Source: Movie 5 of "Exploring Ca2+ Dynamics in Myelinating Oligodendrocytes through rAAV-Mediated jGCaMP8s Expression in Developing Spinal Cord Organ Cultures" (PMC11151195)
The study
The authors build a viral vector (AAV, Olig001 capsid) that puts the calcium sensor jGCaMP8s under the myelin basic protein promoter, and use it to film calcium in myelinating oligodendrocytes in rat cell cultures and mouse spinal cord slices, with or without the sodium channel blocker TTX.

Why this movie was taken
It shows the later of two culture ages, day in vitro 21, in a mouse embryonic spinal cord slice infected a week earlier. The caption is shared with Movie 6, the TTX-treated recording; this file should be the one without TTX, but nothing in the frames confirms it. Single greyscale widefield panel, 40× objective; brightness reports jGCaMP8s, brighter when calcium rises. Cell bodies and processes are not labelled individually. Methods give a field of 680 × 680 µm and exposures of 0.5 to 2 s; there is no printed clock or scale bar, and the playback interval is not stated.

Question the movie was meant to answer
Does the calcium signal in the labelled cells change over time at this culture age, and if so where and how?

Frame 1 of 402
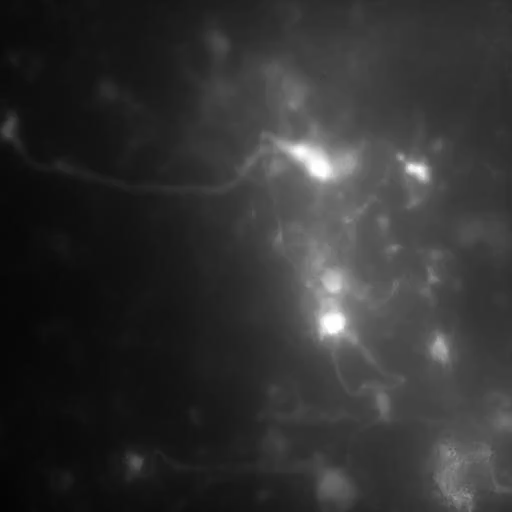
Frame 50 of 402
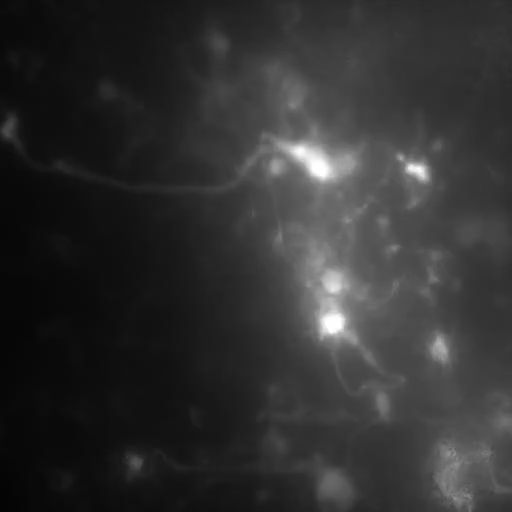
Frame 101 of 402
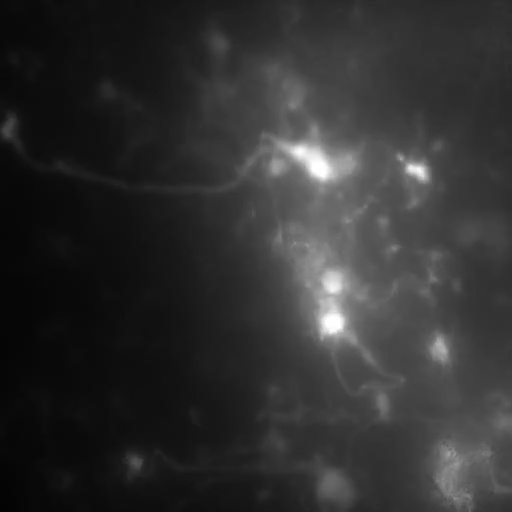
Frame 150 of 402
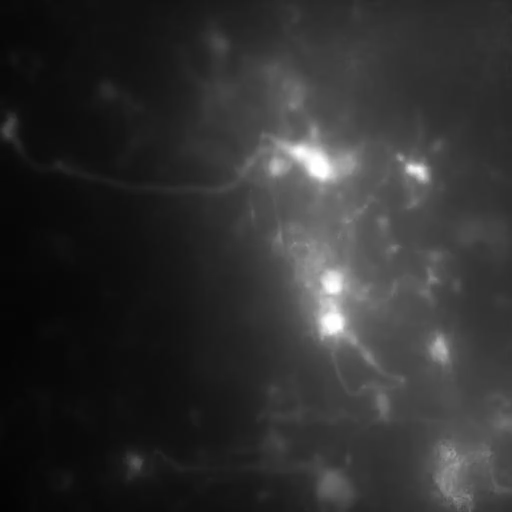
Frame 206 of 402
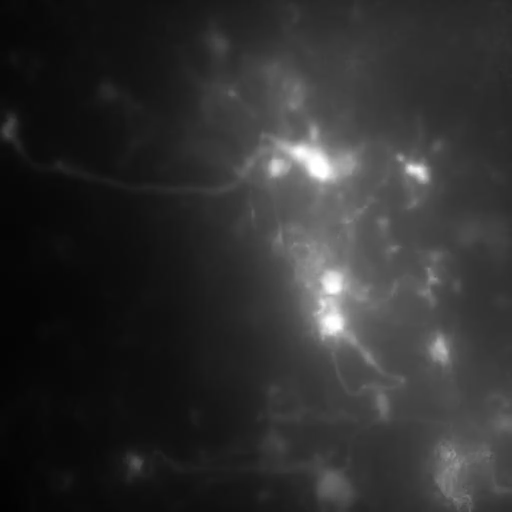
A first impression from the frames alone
Brief burst on a slow ramp, ending as a bright core beside a dim lobe. Seen: the body is barely visible at frame 1 and distinct by frames 45-56. The notes record a jump peaking near frame 51 that is about half given back by frame 62. It then climbs to a plateau by about frame 300. From roughly frame 206 the gain is concentrated in a core on one side, while the lobe facing the elongated cell stays dim, so the body does not brighten evenly. Known: calcium can be held in sub-compartments by stores, mitochondria and pumps, and failing cells lose calcium control. Inference: a pulse followed by sustained loading in one sub-compartment, possibly a soma or swelling under stress. Two overlapping bodies, or one rising into focus, would also explain the core and lobe.

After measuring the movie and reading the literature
One small body's slow, partly reversed brightening
In one field of cultured mouse spinal cord, one cell-sized body gave a brief flash of calcium-sensor light, brightened for about six minutes, and had partly dimmed by the end of a later recording, which argues against terminal failure but leaves the cause and cell type untested.

The decisive tests are missing: no calcium-insensitive label, z-stack or viability dye exists for this field. What follows concerns one body in one field.

Seen: a small rounded body beside the elongated cell is flat for 20 frames, creeps up, jumps from 136 to 155 by frame 51, falls to 143 by frame 62, then climbs to about frame 300. Of 19 regions measured, only its core jumps. Matching the Fig. 4b' event suggests 1.5 s per frame, so the flash decays in 15-20 s and the ramp lasts about six minutes.

The reader's spatial account needs turning round. The core acts alone early: by frame 51 it gains 33 levels, the lobe 3. From about frame 80 the lobe joins and reaches 2.7 times its starting contrast. The bright final core is clipped, though its mostly unclipped margin also levels.

Focus is the main rival. Against a real rise, the edge narrows from 9.0 to 6.5 pixels by frame 51, widens slightly as the body dims in Movie 6, the image drifts, and some structures, including the left-end one, sharpen. For it, edge width is constant while contrast doubles after frame 51, the flash reverses within seconds, and surrounding light grows rather than shrinks while distant background bleaches, although brightening neighbours add to that light. I favour a real sensor change with possible focus contribution.

Movie 6, labelled TTX, shows the same body with shape intact, falling from 235 to 175. Its contrast loses 44% while the field mean loses 6%, so bleaching alone fits poorly. The fall is incomplete: contrast remains about twice the Movie 5 start. A second body ramps and falls too, without the flash; 2 bodies in all. This makes terminal calcium overload unlikely; reversible stress is open. TTX, re-positioning and an unfilmed gap prevent assigning a cause.

One cell or two is unresolved. The delayed lobe and a rate correlation of 0.26 favour two objects or compartments; one pattern with 99% of variance and a shared outline favour one, weakly. Sequestration in stores has no direct support.

The paper shows the body unremarked in Fig. 4B and counts processes. Elsewhere soma events are called relatively rare, or absent while others reported them; filled somata are known in injured neurons. What remains new is one body's time course, of modest interest.

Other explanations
1. Body or core drifting into focus. For: all items under Against above. Against: constant edge width through the later doubling; burst returns within seconds; other edges are mixed, not uniformly sharper (right cell 0.109 to 0.106, elongated cell 0.084 to 0.077, lower right 0.116 to 0.123). Sole cause 18%; contributor about 50%. A z-stack would test it and cannot be run.
2. Two overlapping objects. For: lobe nearly silent in the burst, starts about frame 80; rate correlation 0.26. Against: 99.2% of variance in one pattern (but a shared ramp alone can give that), one smooth outline and shared decline in Movie 6 (core 126 to 71, lobe 71 to 46). About 40%, overlapping with the main account.
3. Sequestration in one sub-compartment of a stressed cell. For: sustained load; filled somata known in injured neurons. Against: lobe rises 2.7-fold, later fall, shape kept. Terminal failure about 5%; reversible stress about 20%, not excluded.
4. Codec or clipping. Explains the flat core top and small steps, not burst or ramp. Whole cause <3%.
5. Spill-over from the elongated cell, itself near saturation (247 to 253) so unreadable. Gain maps peak on the small body. <5%.

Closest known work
Nearest: PMC11151195 (source, opened): slow spontaneous events in the same preparation and sensor, measured in processes; Fig. 4B displays the body. Left as new: only the time course of 1 body (burst, delayed lobe, ramp, partial fall).
PMC7438061 (opened in passages): spontaneous process-restricted transients in cultured oligodendrocytes; states it lacked somatic transients, unlike Krasnow et al. 2018. Differs: processes.
PMC10767123 (opened in passages): imaging limited to processes, soma events "relatively rare". Differs: no ramp described in passages read.
PMC11232372 (opened in passages): injured, calcium-loaded neurons look GCaMP-filled. Differs: neurons linked to cell death.
Krasnow 2018, Baraban 2018, Battefeld 2019: cited there, not found by search, not opened; Krasnow may already cover somatic transients, so novelty against it is untested.

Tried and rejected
Two-Gaussian fits: second component ran to bounds and took in the elongated cell's edge (rms to 8), not used. Two-part NMF: both parts peaked on the core, no clean separation. First contour crop placed too low. One region in a check fell outside the image and was dropped. Gain maps of Movies 3, 4 and 9 include drift and other cells. Searches for a somatic burst-and-ramp in oligodendrocytes found none.

